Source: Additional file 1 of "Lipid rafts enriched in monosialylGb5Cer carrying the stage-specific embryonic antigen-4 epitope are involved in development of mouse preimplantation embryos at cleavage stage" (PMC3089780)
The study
The authors examine MSGb5Cer, a glycosphingolipid carrying the SSEA-4 epitope, in mouse preimplantation embryos. They ask where it lies and how it relates to cholesterol, F-actin, E-cadherin and cell division.

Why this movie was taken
It is the live-imaging part of the basic description, in untreated embryos. A zygote from superovulated BDF1 mice, collected 22-26 h after hCG, was stained for 20 min with Alexa Fluor 488-conjugated 6E2 antibody against MSGb5Cer (green) and DAPI for nuclei (DNA, red), then filmed at 37°C in M16 medium during mitosis. Single panel. Spinning disk confocal with deconvolution; sections were taken about 2 µm apart, but whether each frame is one section or a projection is not stated. Frames are 15 min apart, played at 2 per second; 24 frames, so about 5 h 45 min if none are missing. No clock or scale bar is visible in the frames supplied; when filming starts relative to the start of culture is not stated.

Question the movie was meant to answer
How is MSGb5Cer distributed over the cell surface as the embryo divides, and does this change with time?

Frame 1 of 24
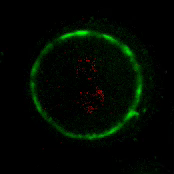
The one-cell mouse embryo is still a single, undivided cell, probably in late interphase before its first mitosis. DAPI marks two separate, speckled chromatin territories lying close together near the cell centre, which fits maternal and paternal pronuclei that have migrated inward but not yet condensed their chromosomes on a common spindle. The weak signal leaves their envelopes and exact stage uncertain.

MSGb5Cer is a glycolipid whose ceramide tail sits in the outer leaflet of the plasma membrane, with its sialylated sugar head, the SSEA-4 epitope, facing outward. The 6E2 antibody accordingly outlines the whole cell surface and leaves the cytoplasm nearly dark. The lipid is already uneven at two scales: short bright stretches alternate with dimmer ones, and one broad side, a little over a third of the outline, carries only slightly more than half the label of the rest. Such patches could reflect lipid microdomains or microvillus-rich membrane, though antibody crosslinking could also cluster the lipid, and uneven antibody access could contribute to the dim side. A small, strongly labelled projection on the brighter part may be membrane next to the second polar body, but no polar body is resolved.

In dividing cells generally, an actomyosin ring pulls in the equator while membrane is redistributed and added. The experiment asks whether MSGb5Cer stays spread out or concentrates at particular regions as this happens. Because the antibody was applied beforehand, it mainly follows lipid already at the surface.

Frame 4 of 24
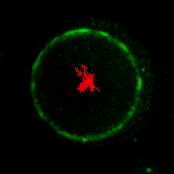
The zygote has entered its first mitosis and is gathering the two parental chromosome sets, probably in prometaphase. DAPI still marks two speckled territories for the first 15 min. In the next interval the chromatin condenses into two bright clusters joined by a thin bridge, and by 45 min these have drawn together into one irregular mass with protruding arms. The pronuclear envelopes have therefore probably broken down, letting spindle microtubules capture the chromosomes. In other mouse zygotes, each parental genome first builds its own spindle before the two align, which would fit the two-cluster stage, but microtubules are unlabelled here. No flat metaphase plate is visible yet.

MSGb5Cer stays all around the surface, patchy and without equatorial enrichment, so chromosome congression has not visibly reorganised it. The labelled projection disappears as the chromosomes condense; mitotic cortical tension may have smoothed it away, or it may have left the focal plane, so its link to the polar body remains unproven.

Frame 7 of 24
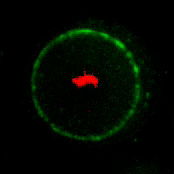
The zygote has brought most of its chromosomes to the spindle equator and is probably in late prometaphase or metaphase. Alignment is fast at first: within 15 min the protruding arms draw into a bar, which then only narrows and straightens over the next 30 min. The bar is probably a metaphase plate seen edge-on, although one thin protrusion suggests a chromosome arm or a lagging chromosome. The cell stays round, with no anaphase separation. The wait is normal for this division: in other mouse zygotes about 96 min pass between envelope breakdown and anaphase, and blocking the spindle checkpoint shortens this only slightly, because APC/C itself is activated late (PMC5575289). Unattached kinetochores therefore need not be what holds this cell.

MSGb5Cer patches remain recognisable for 45 min, so the labelled lipid is not mixing freely, whether held by membrane domains, cortical actin or antibody crosslinking. One patch that starts beside the plate's plane slides by about 15-20 degrees along the surface, away from the prospective equator, and a patch near one future pole moves by a similar angle, while two others barely move. Because they move unequally, local cortical flow explains this better than rotation of the whole cell. If the spindle lies perpendicular to the plate, the brightest stretch runs from one future pole part of the way to the equator, and the prospective furrow region shows no enrichment.

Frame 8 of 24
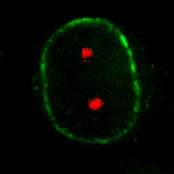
The zygote has passed the spindle checkpoint and segregated its chromosomes, so it is now in late anaphase or early telophase. Within 15 min the single plate has become two compact DAPI masses, separated by about half the original cell diameter. Underneath, APC/C-Cdc20 would have triggered separase to cut cohesin, with kinetochore fibres and then spindle elongation carrying the sisters apart. Tiny DAPI specks trail one set on its equatorial side, perhaps chromosome arms or lagging chromatin.

The cell has lengthened along the spindle axis and its flanks have flattened, probably through early equatorial contraction and polar relaxation, but no clear furrow cuts in. A small labelled fold lies near one pole, off the division plane; polar body contact could explain it.

MSGb5Cer patches persist through this reshaping. The strongest now line one flank between pole and equator, while the opposite flank stays dimmer, so the lipid forms no symmetrical equatorial band. The separation axis confirms the spindle orientation inferred earlier.

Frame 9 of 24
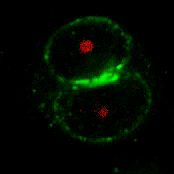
The zygote has cleaved, or nearly so, into two blastomeres, and MSGb5Cer has concentrated where they meet. Within 15 min the flattened flanks have given way to two rounded cells, probably through actomyosin ring constriction plus membrane addition. Final abscission cannot be judged here. The DAPI masses have moved clearly farther apart, from about half to nearly two-thirds of the original cell diameter, fitting continued spindle elongation and the movement of nuclei toward the centres of the new cells. The upper mass is larger and dimmer, fitting telophase decondensation; the fainter lower one may partly lie out of focus.

Two apposed membranes should only about double the signal, yet the interface is roughly three to four times brighter than the thinned, punctate outer surface, so enrichment is likely, although folded or tilted membrane could add to it. The total label in view rises by only about a tenth while the free surface dims, which is what moving existing lipid would give. Because the antibody marks pre-existing lipid, cortical flow probably swept patches into the furrow; recycling of internalised lipid is an alternative. The strong flank patches have gone, and the interface is thickest toward that side, which supports ingression carrying them inward. Enrichment therefore appears with furrowing, not during chromosome alignment.

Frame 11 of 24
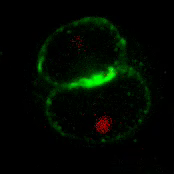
The two daughter blastomeres are settling into interphase, and MSGb5Cer stays concentrated at their contact for 30 min after cleavage, so the enrichment outlasts rapid furrow ingression. The contact's separate patches, including one near its edge, draw into a more continuous band with one thick region, while its total label hardly changes. Probably the membranes are flattening together while cortical actin, cholesterol-rich domains or antibody crosslinking hold the lipid there. With the edge patch drawn in, both outer margins of the contact are now dim, which suggests that the lipid occupies a local domain rather than simply following all contacting membrane. Sorting to the contact is incomplete: patches persist on the free surface, and one on the upper blastomere's flank, away from the thick part of the contact, becomes more than twice as strong within 15 min, by local gathering or by coming into focus.

The lower daughter's chromatin becomes larger and rounder and moves away from the contact, fitting decondensation, nuclear re-formation and microtubule-based positioning. The upper one fades to specks as the lower strengthens. This opposite change supports the lower daughter's earlier faintness being focal, and the upper nucleus has probably now tilted out of the section.

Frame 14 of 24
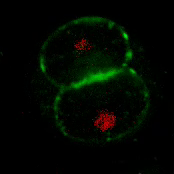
The two-cell embryo is smoothing and thinning its new contact, so MSGb5Cer stays enriched there but less intensely. The thick, lumpy deposit persists for the first 15 min, thins and dims mainly over the next 15 min, then becomes a more even band, having lost about two-fifths of its label. The blastomeres are probably flattening folds left by furrowing while the lipid spreads along the contact, including out of the imaged plane. Bleaching alone would not spare the free-surface patches, some of which brighten beside one contact edge, so some lipid may be escaping sideways there. That route looks small, however: the free surface as a whole gains only a few percent, and about two-thirds of the label lost from the contact reappears nowhere in view. Endocytosis or a tilting contact could also dim the band, and haze on one side fits tilt. The contact's margin beside the brightening patches has not gained label; it only looks less dim because the centre has faded.

Both daughters' DAPI regions look larger than at the start of the interval, consistent with nuclei decondensing and swelling as interphase proceeds. The upper one's return supports its earlier loss being focal.

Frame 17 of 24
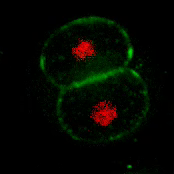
The two-cell embryo is in interphase and keeps evening out its contact, with MSGb5Cer still enriched there but no longer outshining the brightest free-surface patches. The band loses its thick centre mostly in the first 15 min, then thins slowly. It becomes more even because the centre loses about a third of its brightness while the dim margins stay as they were, not because label fills them. This fits fold flattening with lipid spreading out of the imaged plane, though endocytosis, antibody loss or bleaching could contribute.

Beside one contact edge, two patches on one blastomere give way to a single elongated patch that then persists, probably by coalescence. Its neighbour's nearby patch lengthens and brightens. Lipid can therefore move locally without mixing completely, perhaps restrained by cortical actin or crosslinking. Discrete MSGb5Cer specks also become roughly three times as dense inside the blastomeres, mostly over the last 30 min, and most of those present 15 min before the end are still in place in the latest frame. They are probably endocytic vesicles carrying antibody-bound lipid, although no vesicle marker tests this.

Both DAPI regions enlarge and shift toward their cell centres, fitting nuclear swelling and cytoskeletal centring. The upper nucleus's fluctuating signal suggests that focus still contributes.

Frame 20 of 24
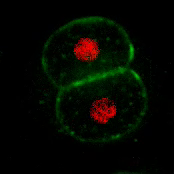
The two-cell embryo has reached a slower phase of interphase, with the contact nearly stable and both nuclei rounding up. MSGb5Cer still forms a continuous band between the blastomeres, only slightly thinner over 45 min, so most of the redistribution that followed cleavage is over. The margin beside the flanking patches now begins to gain label, by about a fifth, as the middle weakens a little, the first sign that lipid really fills it. The two patches flanking that contact edge stay in place, whereas the patch on the upper blastomere's opposite flank weakens, mainly in the last 15 min, through spreading or a focal shift. Persistent patches again argue against free mixing.

Discrete MSGb5Cer specks inside both blastomeres stay about as numerous as at the start of the interval, and most can be followed in place from one frame to the next. Such lasting structures strengthen the case for endosomes holding antibody-bound lipid over noise. Crosslinking could have promoted the uptake, and the modest signal means most visible label remains at the surface.

The upper nucleus changes from ragged to nearly circular, while the lower develops DAPI-poor gaps, perhaps nucleolar precursor bodies, which contain little DNA. By about 2 h 45 min after cleavage, the nuclei could be replicating DNA, but nothing here reports S phase.

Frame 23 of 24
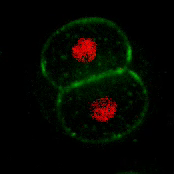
The two-cell embryo is holding a near-steady interphase arrangement, and about 3 h 30 min after cleavage MSGb5Cer still forms a continuous band along the contact. Within the band, label gathers modestly into a compact spot at the once-dim margin in the first 15 min and stays there, while the middle becomes slightly weaker. Lipid may be collecting where the contacting membranes curve apart, though a small fold could also brighten that edge. The lower blastomere's adjacent patch lengthens and softens, fitting slow lateral spreading, while its neighbour's patch remains compact.

The upper blastomere's opposite flank patch regains strength within 15 min and persists, so its earlier weakening was probably focal rather than spreading. Internal MSGb5Cer specks persist without clearly increasing, giving no sign of faster endocytosis.

Nuclear size has levelled off. The upper nucleus is notched again and the lower one's DAPI-poor gaps shift, so neither outline nor gaps securely reports rounding or nucleolar precursor bodies.

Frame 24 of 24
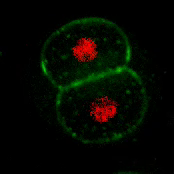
The two-cell embryo ends the movie in interphase with its surface pattern largely unchanged, about 3 h 45 min after cleavage. MSGb5Cer keeps its continuous band along the contact, and the compact spot near one edge persists. The faint gap between that edge and the lower blastomere's neighbouring patch now looks bridged, as that patch dims slightly, while the patch on the upper blastomere's opposite flank brightens by roughly a quarter. Lipid may be exchanging around the corner, but one frame cannot separate any of this from a small tilt, and label rises slightly over the whole embryo, which favours a focal change. Several internal specks look a little sharper without a convincing rise in number, so uptake, if that is what they report, remains slow.

The lower nucleus's DAPI signal thins on its contact-facing side without a change in nuclear size, more likely noise or focus than chromatin remodelling.

Overall, this embryo carries patchy lipid through chromosome alignment, concentrates it at the new contact as it cleaves, then partly evens it out. Furrow-directed flow fits that timing, but a prelabelled lipid in one unperturbed embryo cannot establish the mechanism or exclude antibody crosslinking.

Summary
This zygote completes its first mitosis and cleavage, then spends the remaining time in two-cell interphase. From 0 to 45 min, the two parental chromatin territories condense and join; by 1 h 30 min they form a probable metaphase plate. The chromosome sets are separated by 1 h 45 min, and two blastomeres are present by 2 h.

MSGb5Cer, held in the outer membrane leaflet by its ceramide tail, stays patchy and lopsided around the surface through chromosome alignment. As the cell cleaves, the lipid becomes strongly concentrated at the new contact, three to four times above the free surface, probably carried by actomyosin-driven cortical flow, while much of the free surface dims. The deposit is thick and lumpy at 2 h 30 min, then loses about half its label to leave a more even band by about 4 h, which changes little until 5 h 45 min. Its centre fades while its margins stay dim; one margin gains label only later. Fold flattening and spreading out of the imaged plane probably explain most of this. Labelled specks, probably endocytic, accumulate inside the blastomeres from about 3 h 45 min. Meanwhile, the daughter nuclei decondense, enlarge and level off in size.

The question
MSGb5Cer covers the whole surface unevenly and does change with time: it is patchy before division (frames 1-7), shows no symmetrical equatorial band in late anaphase (frame 8), and is concentrated at the new contact at cleavage (frames 9-11). The enrichment then partly evens out (frames 12-17) and stays as a band beside free-surface patches (frames 20-24).

The movie answers the descriptive question clearly for the visible surface of this embryo, but only partly in general. There is one embryo, perhaps one optical section, and a 15-min gap across furrowing. The antibody, applied beforehand, may cluster lipid and largely misses newly delivered lipid. Mechanism stays open.

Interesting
1. The lipid enters the contact unequally. One flank carries the strongest patches in frame 8, and the contact is thickest toward that side in frames 9-11. Furrow ingression may be asymmetric or may inherit earlier patches. Moderately sure of the asymmetry, less of its cause. Test with fast volumetric imaging, a myosin reporter and monovalent Fab labelling.

2. Label leaves the visible contact after cleavage, and most of it is unaccounted for. Between frames 11 and 17 the contact loses about half its label, yet the free surface gains only about 6%, despite brightening patches beside one edge. The cell interiors gain more, as haze and discrete lasting specks, but over half of the loss reappears nowhere in view. It may have spread out of plane, been shed or bleached. Fairly sure of the dimming and of the specks, unsure of the route. Test by full volumes, photoconverting labelled contact lipid, blocking dynamin, and following endosome markers.

3. Small DAPI specks trail one chromosome set in frame 8. They could be lagging chromatin, perhaps from incomplete alignment of the parental genomes, or ordinary chromosome arms; no micronucleus is seen later. Low confidence. Test with H2B and kinetochore reporters in full volumes, with unlabelled controls for DAPI or light damage.

